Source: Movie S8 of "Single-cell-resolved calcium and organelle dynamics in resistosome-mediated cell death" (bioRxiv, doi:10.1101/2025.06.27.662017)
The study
The authors use a copper-inducible system in Nicotiana benthamiana leaves to switch on the pathogen effector AVRblb2. The immune receptor Rpi-blb2 detects it and activates the helper receptor NRC4, which leads to hypersensitive cell death. They film calcium and organelles in single living cells during this response.

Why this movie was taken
It is the Golgi part of the organelle survey. Leaf epidermal cells transiently express GmMan49-mCherry (magenta, cis-Golgi; the caption calls it RFP) and NRC4-GFP (yellow). Other constructs are presumably as in the companion movies (Rpi-blb2, inducible AVRblb2, CUP2-p65), with copper given two days after agroinfiltration; the plant genotype is not stated for this movie. Panels, left to right: GmMan49-mCherry, NRC4-GFP, merge. Confocal time-lapse, 106 frames, about 10 s apart if evenly spaced. The printed clock, read as h:min:s, runs from -4:37 to 13:17; zero is presumably a reference point taken from the NRC4-GFP channel, not copper addition. Scale bar 20 µm.

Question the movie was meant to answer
How do Golgi bodies behave over time in cells in which NRC4 is being activated, and how does this relate in time to the NRC4-GFP signal?

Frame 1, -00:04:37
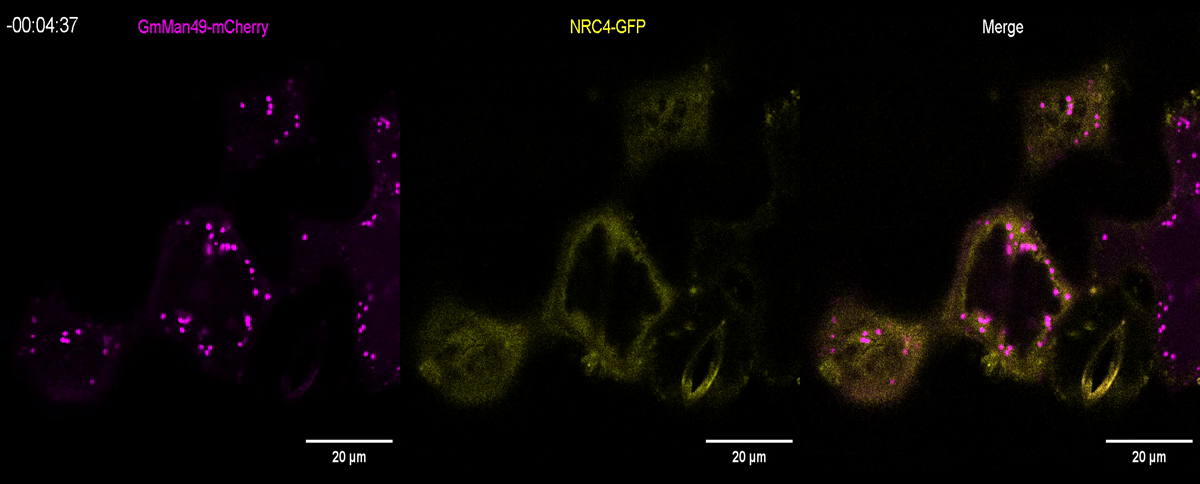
These are leaf epidermal cells, each with a large vacuole that presses the cytoplasm into a thin layer with thicker pockets and strands. A plant cell's Golgi is split into many separate stacks; in healthy cells these stay close to the ER and are carried along actin by myosin motors while they process cargo for the wall, plasma membrane and vacuole. GmMan49-mCherry marks the cis side of each stack. NRC4 is the helper receptor that, in other work, assembles into a calcium-permeable resistosome at the plasma membrane once Rpi-blb2 detects AVRblb2. The experiment asks whether Golgi traffic and structure hold up as NRC4 activates, and when they fail.

For now the cells still look compartmentalised. In the central cell, compact, separate Golgi bodies sit within the cytoplasm bordering the vacuole, and NRC4-GFP is mostly diffuse there and largely excluded from the vacuole, as expected if most of it is still inactive. A few brighter NRC4 specks at the cell's lower edge are too sparse to call resistosomes. Expression is mosaic: the right-hand cell has Golgi label but little NRC4. The bright stomatal rim is probably wall autofluorescence. One frame cannot show whether the stacks are moving.

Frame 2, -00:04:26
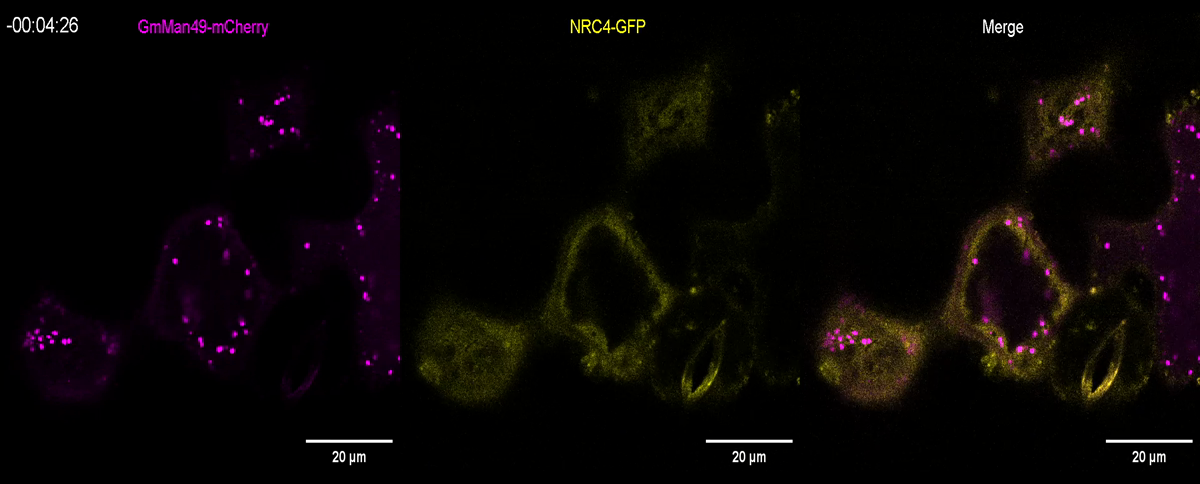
The Golgi stacks are moving, which settles what the first frame could not. Within 11 s the file of stacks along the central cell's right flank has largely dispersed, the group at its upper end has thinned to a few, and about a dozen have gathered in the left-hand cell. The stacks are rearranged too thoroughly to match one by one, and some probably slipped out of the optical section. Such wholesale rearrangement fits active streaming, probably myosin XI hauling stacks along actin, and Brownian drift is unlikely to redistribute them so far. The cytoplasm is also remodelling, since the strand dipping into the vacuole from the central cell's top is no longer in the plane.

Streaming needs ATP and intact actin, and in other plant work high cytosolic calcium stalls myosin XI, so a large sustained calcium rise is unlikely here yet. The stacks remain compact, and NRC4-GFP stays diffuse with no new puncta, so there is no sign of activation or Golgi failure.

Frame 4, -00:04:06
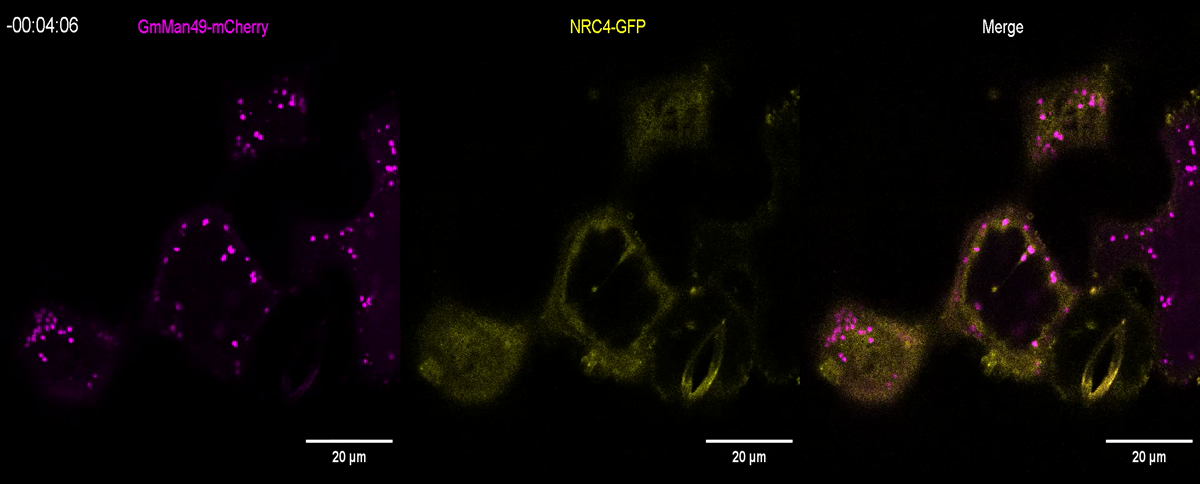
The central cell now has a thin strand of cytoplasm crossing its vacuole, more evidence that its actin and streaming still work. At -4:16 the cytoplasm on its upper right flank bulged inward as a short stub carrying Golgi stacks. Ten seconds later a thread about 13 µm long runs from there to a small NRC4-GFP bead inside the vacuole, with stacks clustered at its base. Such strands are tonoplast-sheathed tunnels, usually supported by actin bundles. This one may have extended or swung into the optical section. The bead is probably cytosol where the strand thickens or turns out of plane; NRC4 there need not be activated.

The stacks keep redistributing in the central, upper and left-hand cells, but not all at once: bright clusters on the central cell's upper right flank hold nearly the same positions across the last 10 s while stacks along the bottom thin out. That fits the stop-and-go movement known for plant Golgi. The stacks stay compact, and the rest of the NRC4-GFP stays diffuse.

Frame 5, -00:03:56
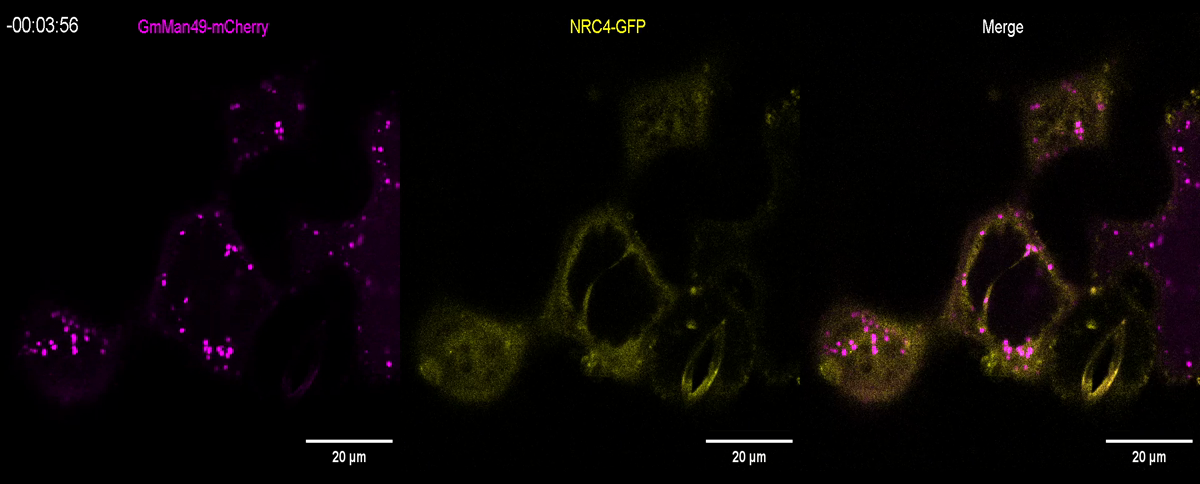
The central cell's strand now bridges the vacuole, running about 20 µm from the upper right flank to the cytoplasm at the lower left. The thicker lower half begins almost where the NRC4-GFP bead sat 10 s ago, which supports reading that bead as cytosol where the strand left the optical plane. The strand therefore probably shifted into view and need not have grown. A compact Golgi stack sits inside this thicker part, so the strand is wide enough there to carry stacks and is probably an actin-based shortcut across the cell. One frame cannot give that stack's direction.

Stacks have also returned to the central cell's lower edge, where a cluster of roughly seven or more replaces the sparse few, while those at the strand's upper base have barely moved. The left-hand and upper cells have rearranged theirs too. Streaming therefore continues, with local pauses. NRC4-GFP remains diffuse, with no new puncta that would suggest activation.

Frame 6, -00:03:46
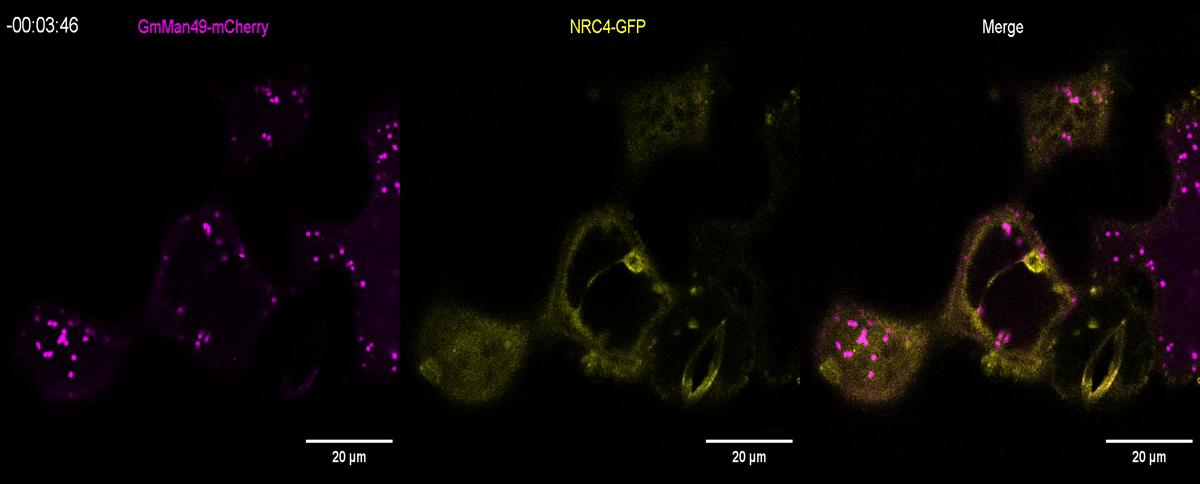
A rounded body about 5 µm across has come into view where the central cell's strand joins its upper right flank, and its dark core is enclosed by a bright, lumpy shell of NRC4-GFP-channel signal. Its abrupt appearance, already that size, suggests streaming carried it into the optical section, with no need for new assembly. It is too small for a typical nucleus and probably a plastid, its shell being cytosolic NRC4 packed around it, plastid-associated NRC4 or autofluorescence. A tonoplast-lined bulb holding vacuolar sap is the main alternative. A single body inside the cell is not evidence of plasma-membrane resistosomes. The lumpy signals at the lower edge could be similar bodies.

The strand still spans the vacuole but has thinned toward its lower end. The tight trio of Golgi stacks at its upper base has broken up, ending that pause, as a new cluster appears near the cell's top and the bottom cluster shrinks to about three. Stacks therefore keep moving and remain compact, while most NRC4-GFP stays diffuse.

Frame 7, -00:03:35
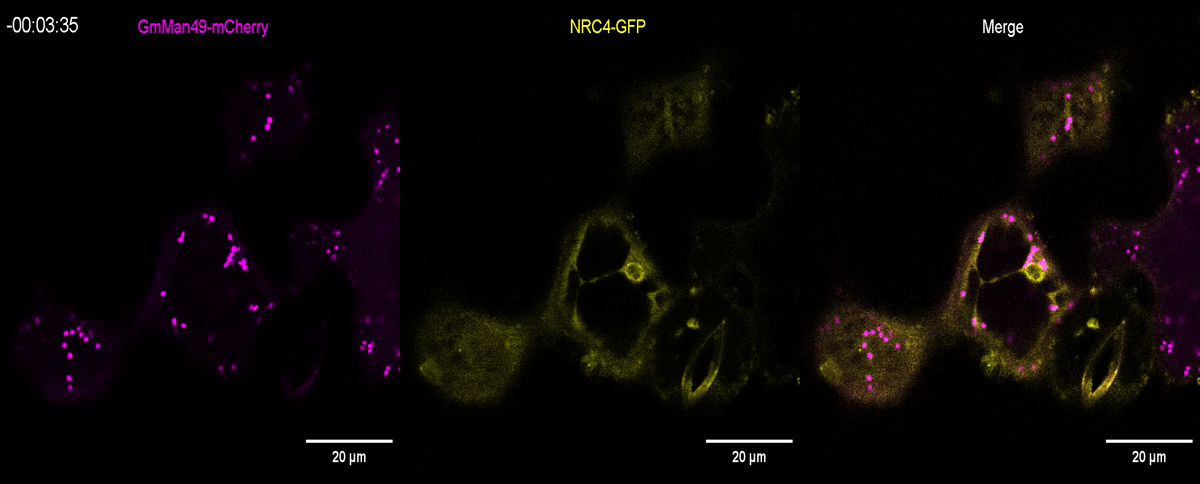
The central cell's strand has become a branched network. From the rounded body it now runs to a three-way junction near the left flank: one arm reaches the flank, and the other drops about 8 µm to roughly where the strand previously ended. The old strand may have been pulled up into a kink by a new side branch, as tensed, actin-supported strands can be, although refocusing onto existing branches is possible. A small cytoplasm-bounded pocket has also appeared on the right flank.

About ten compact Golgi stacks have gathered beside the rounded body and others along the left flank, while the bottom trio has dispersed. In the upper cell, stacks line up on a streak of NRC4-GFP, probably a cytoplasmic strand serving as their track. The body has shifted only about 2 µm and its shell is now a cleaner ring, so it is probably held at the strand's base; its identity remains open. Elsewhere NRC4-GFP is still diffuse, with no sign of activation.

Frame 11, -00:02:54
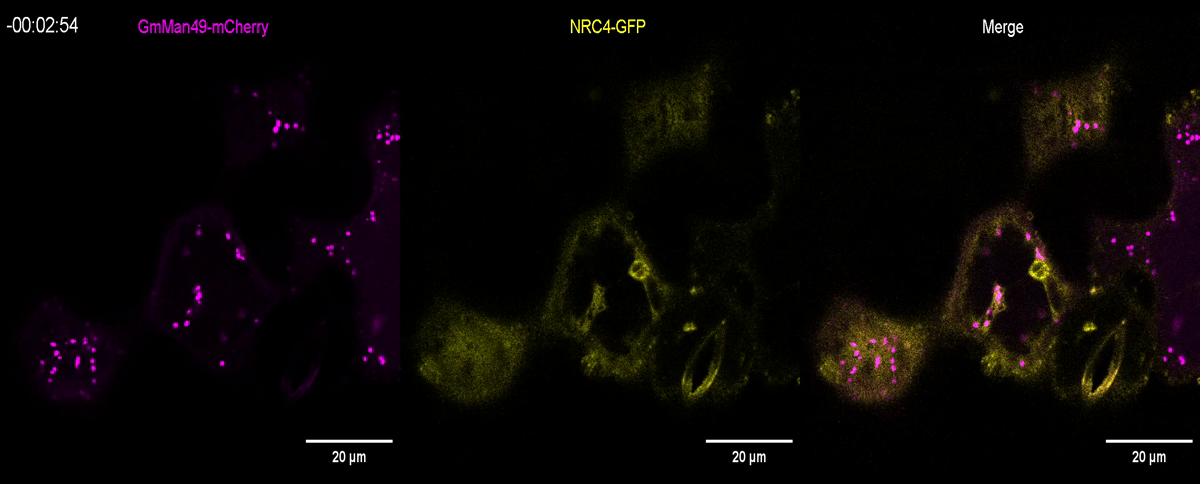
The central cell keeps remodelling its strands, thinning the bridge across its vacuole and gathering cytoplasm at the lower left, so its actin network is still active. The bridge bows at -3:25, appears interrupted at -3:15 with a thick bead at its free end, and by -3:05 is a hair-thin thread to a branched junction lower down. Now the thread is barely detectable in this section, while a tongue of cytoplasm about 10 µm long projects from the lower left and a second strand runs from the rounded body down the right flank. Cytosol may have drained along the first strand into the tongue, though strands tilting out of the section could give the same picture, so the bridge need not be lost.

Golgi stacks follow a similar course. The cluster by the rounded body shrinks to a few, one stack sits out on the strand at -3:15, and several then occupy the tongue. That suggests transport along the strand, but I cannot track individual stacks across. The rounded body stays near the flank, so it is probably anchored there.

Stacks in the neighbouring cells also keep regrouping and remain compact. NRC4-GFP is still mostly diffuse, with no sign of activation.

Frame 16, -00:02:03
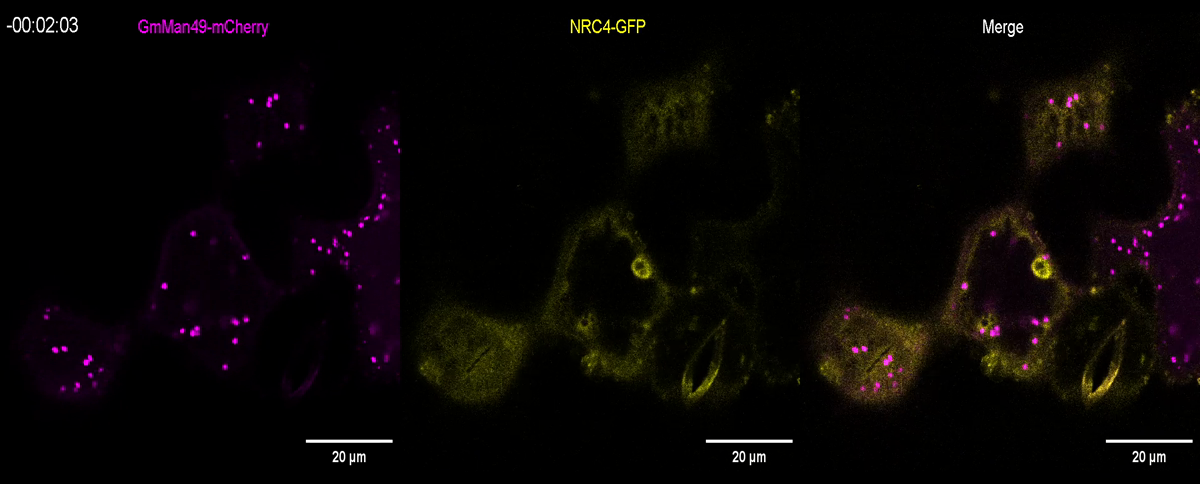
The central cell now withdraws its strand into the lower-left cytoplasm, so its vacuole looks open in this section. At -2:44 fine threads still link the tongue to the rounded body; by -2:34 they are gone and the tongue leans sideways. It then shortens to a stub and ends as a knot with a dark core and several Golgi stacks beside it. Tension on the tonoplast or local loss of actin support could pull it back, and strands turn over this way in healthy cells; tilting out of section could also contribute. The rounded body stays put, so it does not need this strand as an anchor.

Golgi transport continues: stacks regroup along the left flank, and about a dozen form a file along the right-hand cell's edge, probably on a shared actin track. In the left-hand cell, a dark slit about 8 µm long opens in the NRC4-GFP layer, where a brighter ridge of cytoplasm lay ten seconds earlier; it may be a vacuolar fold. NRC4-GFP remains mostly diffuse, without activation-like puncta.

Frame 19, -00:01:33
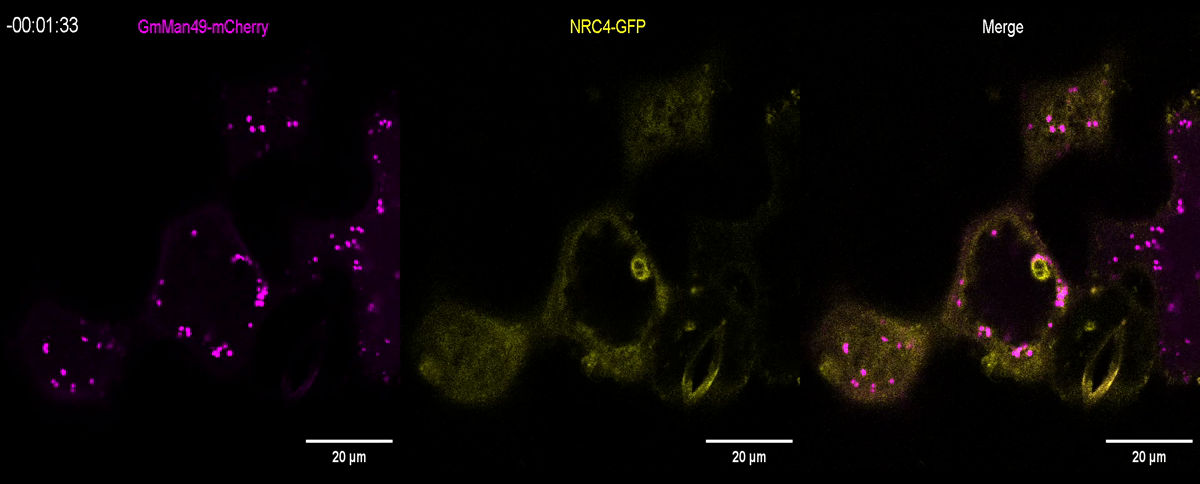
The central cell now keeps its cytoplasm almost entirely in the layer around the vacuole, and its Golgi stacks travel along that layer. The lower-left knot fades by -1:53 and is gone ten seconds later, so the cytoplasm has finished merging back or has left the section, and the vacuole edge is smooth. Meanwhile a tight clump of stacks forms at the lower right at -1:53. At -1:43 stacks string out along the lower right flank, and by -1:33 they form one packed group below the rounded body and another at the bottom. Part of the clump probably streamed up the flank, with a local stall packing it, though I cannot match individual stacks.

A few stacks sit on the rounded body's outer side throughout, perhaps held in slower cytoplasm wedged there. The right-hand cell's file breaks into pairs and small groups.

The left-hand cell's slit has closed by -1:53, which fits a passing fold better than damage. Clustered stacks still look like separate bodies, and NRC4-GFP remains diffuse without activation-like puncta.

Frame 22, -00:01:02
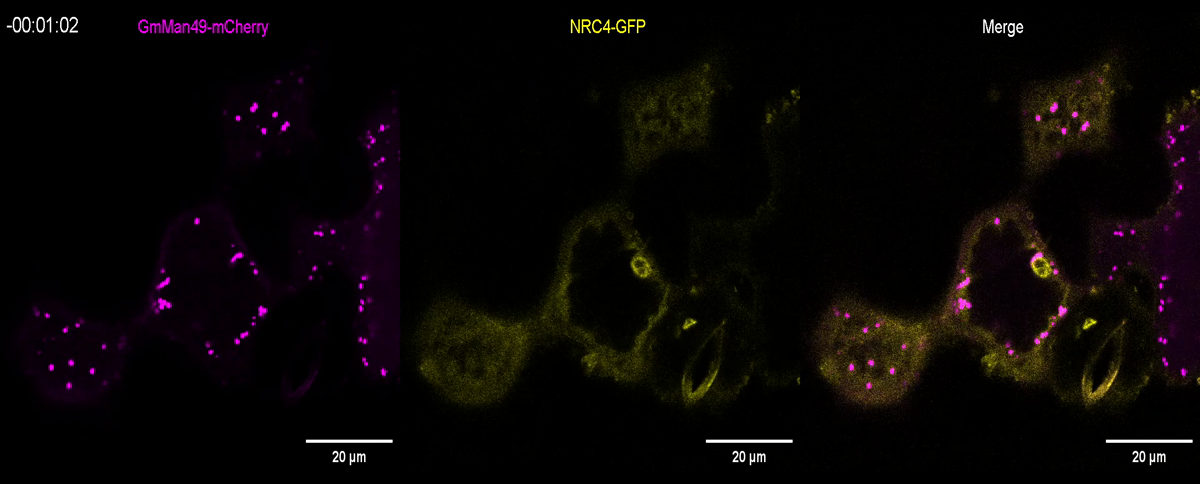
The right-hand cell gives a clear view of Golgi stacks sharing a track. About six stacks bunch at the corner where its side lobe joins the main body at -1:22, string into a file roughly 12 µm long ten seconds later, and have cleared the corner by -1:02, when three sit farther into the lobe. They were probably carried along one actin bundle and released from a brief stall, though I cannot match individual stacks.

In the central cell, the packed group below the rounded body has broken up by -1:22, while the bottom cluster persists until then and disperses next. By -1:02 new clusters occupy the left flank and the lower right. Clumping therefore reverses within 10 to 20 s, which argues against lasting arrest or fusion. A few stacks remain beside the rounded body.

A speck near the stomatal pore brightens in the NRC4-GFP channel, probably a plastid entering focus. NRC4-GFP otherwise stays diffuse, with no sign of activation.

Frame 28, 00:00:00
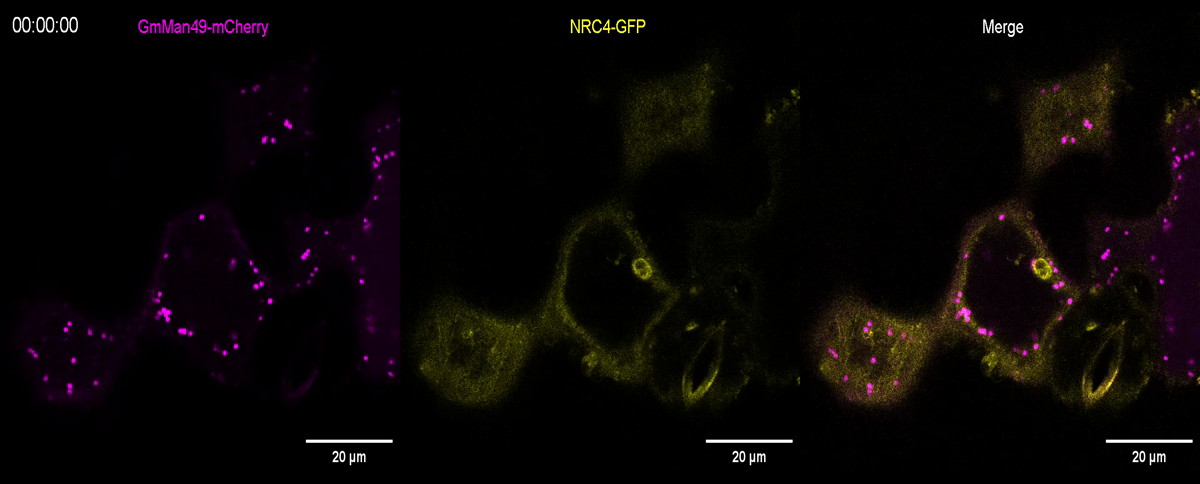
Golgi transport now fails across three whole cells almost in step, unlike the local 10 to 20 s pauses earlier. Stacks in the left-hand, central and upper cells still regroup until about -0:41, barely shift between -0:31 and -0:20, and are essentially fixed by zero. That all three stop within roughly 20 s suggests a shared or spreading trigger. The right-hand cell, poor in NRC4, slows too: its lobe is nearly quiet by zero, but stacks along its main body keep moving.

Failure of actomyosin transport is the likely cause. In this study's actin movie, LifeAct cables in NRC4-expressing cells break up close to the same reference time, so loss of tracks is a good candidate; calcium blocking myosin XI is another, but neither actin nor calcium is labelled here. A strand segment about 5 µm long near the central cell's rounded body shrinks to flecks by -0:11, fitting lost actin support or a move out of plane.

NRC4 also begins to reorganise. From about -0:20 faint parallel filaments show in the left-hand cell, and at zero the first small bright spot forms there, while the patchy NRC4 layer of the upper cell becomes even. That evening-out could be spread onto membrane or simply cytoplasm that has stopped flowing. The stacks remain compact, so movement falters before visible Golgi breakdown.

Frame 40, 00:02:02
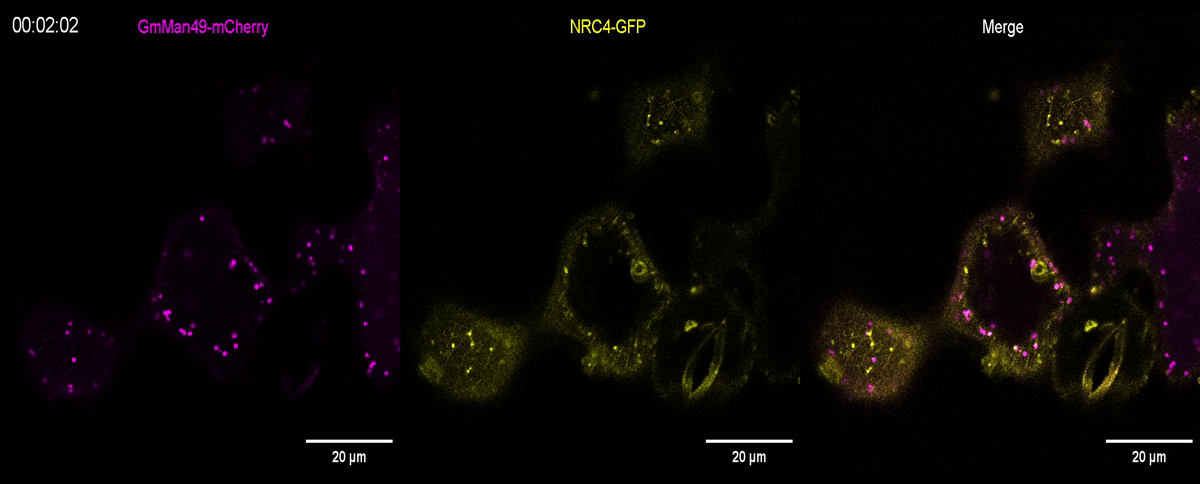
The cells that express NRC4 now gather it into discrete puncta and filaments, the clearest activation-like change so far. Several puncta are present in the left-hand cell by 0:10, the central cell follows from 0:20 to 0:40, and the upper cell from 0:41 to about 1:01. Thin NRC4 filaments appear with them, parallel in the left-hand and central cells. In the upper cell one filament about 7 µm long is drawn by 0:51, then brightens into beads by 1:32 while the stretch between them dims, so some puncta probably form by collecting NRC4 along filaments. Both then hold their places, suggesting anchoring. In other work the related helper NRC2 moves from cytoplasm to plasma-membrane puncta on activation (PMC9975940), but several puncta here lie near the vacuolar side of the cytoplasm, so their membrane is unresolved.

Golgi stacks in these three cells keep the same positions for two minutes, confirming the arrest, which precedes visible puncta by roughly 30 s in the left-hand cell and by a minute or more in the upper cell. Smaller resistosomes, below detection, may already be active. The NRC4-poor right-hand cell only pauses: stacks in its lobe hold nearly still from 0:10 to 1:01, then move again, so lasting arrest goes with NRC4 while the pause may reflect a signal from its neighbours. Most puncta lie apart from the stacks, with some overlap along the central cell's lower edge. The stacks remain compact.

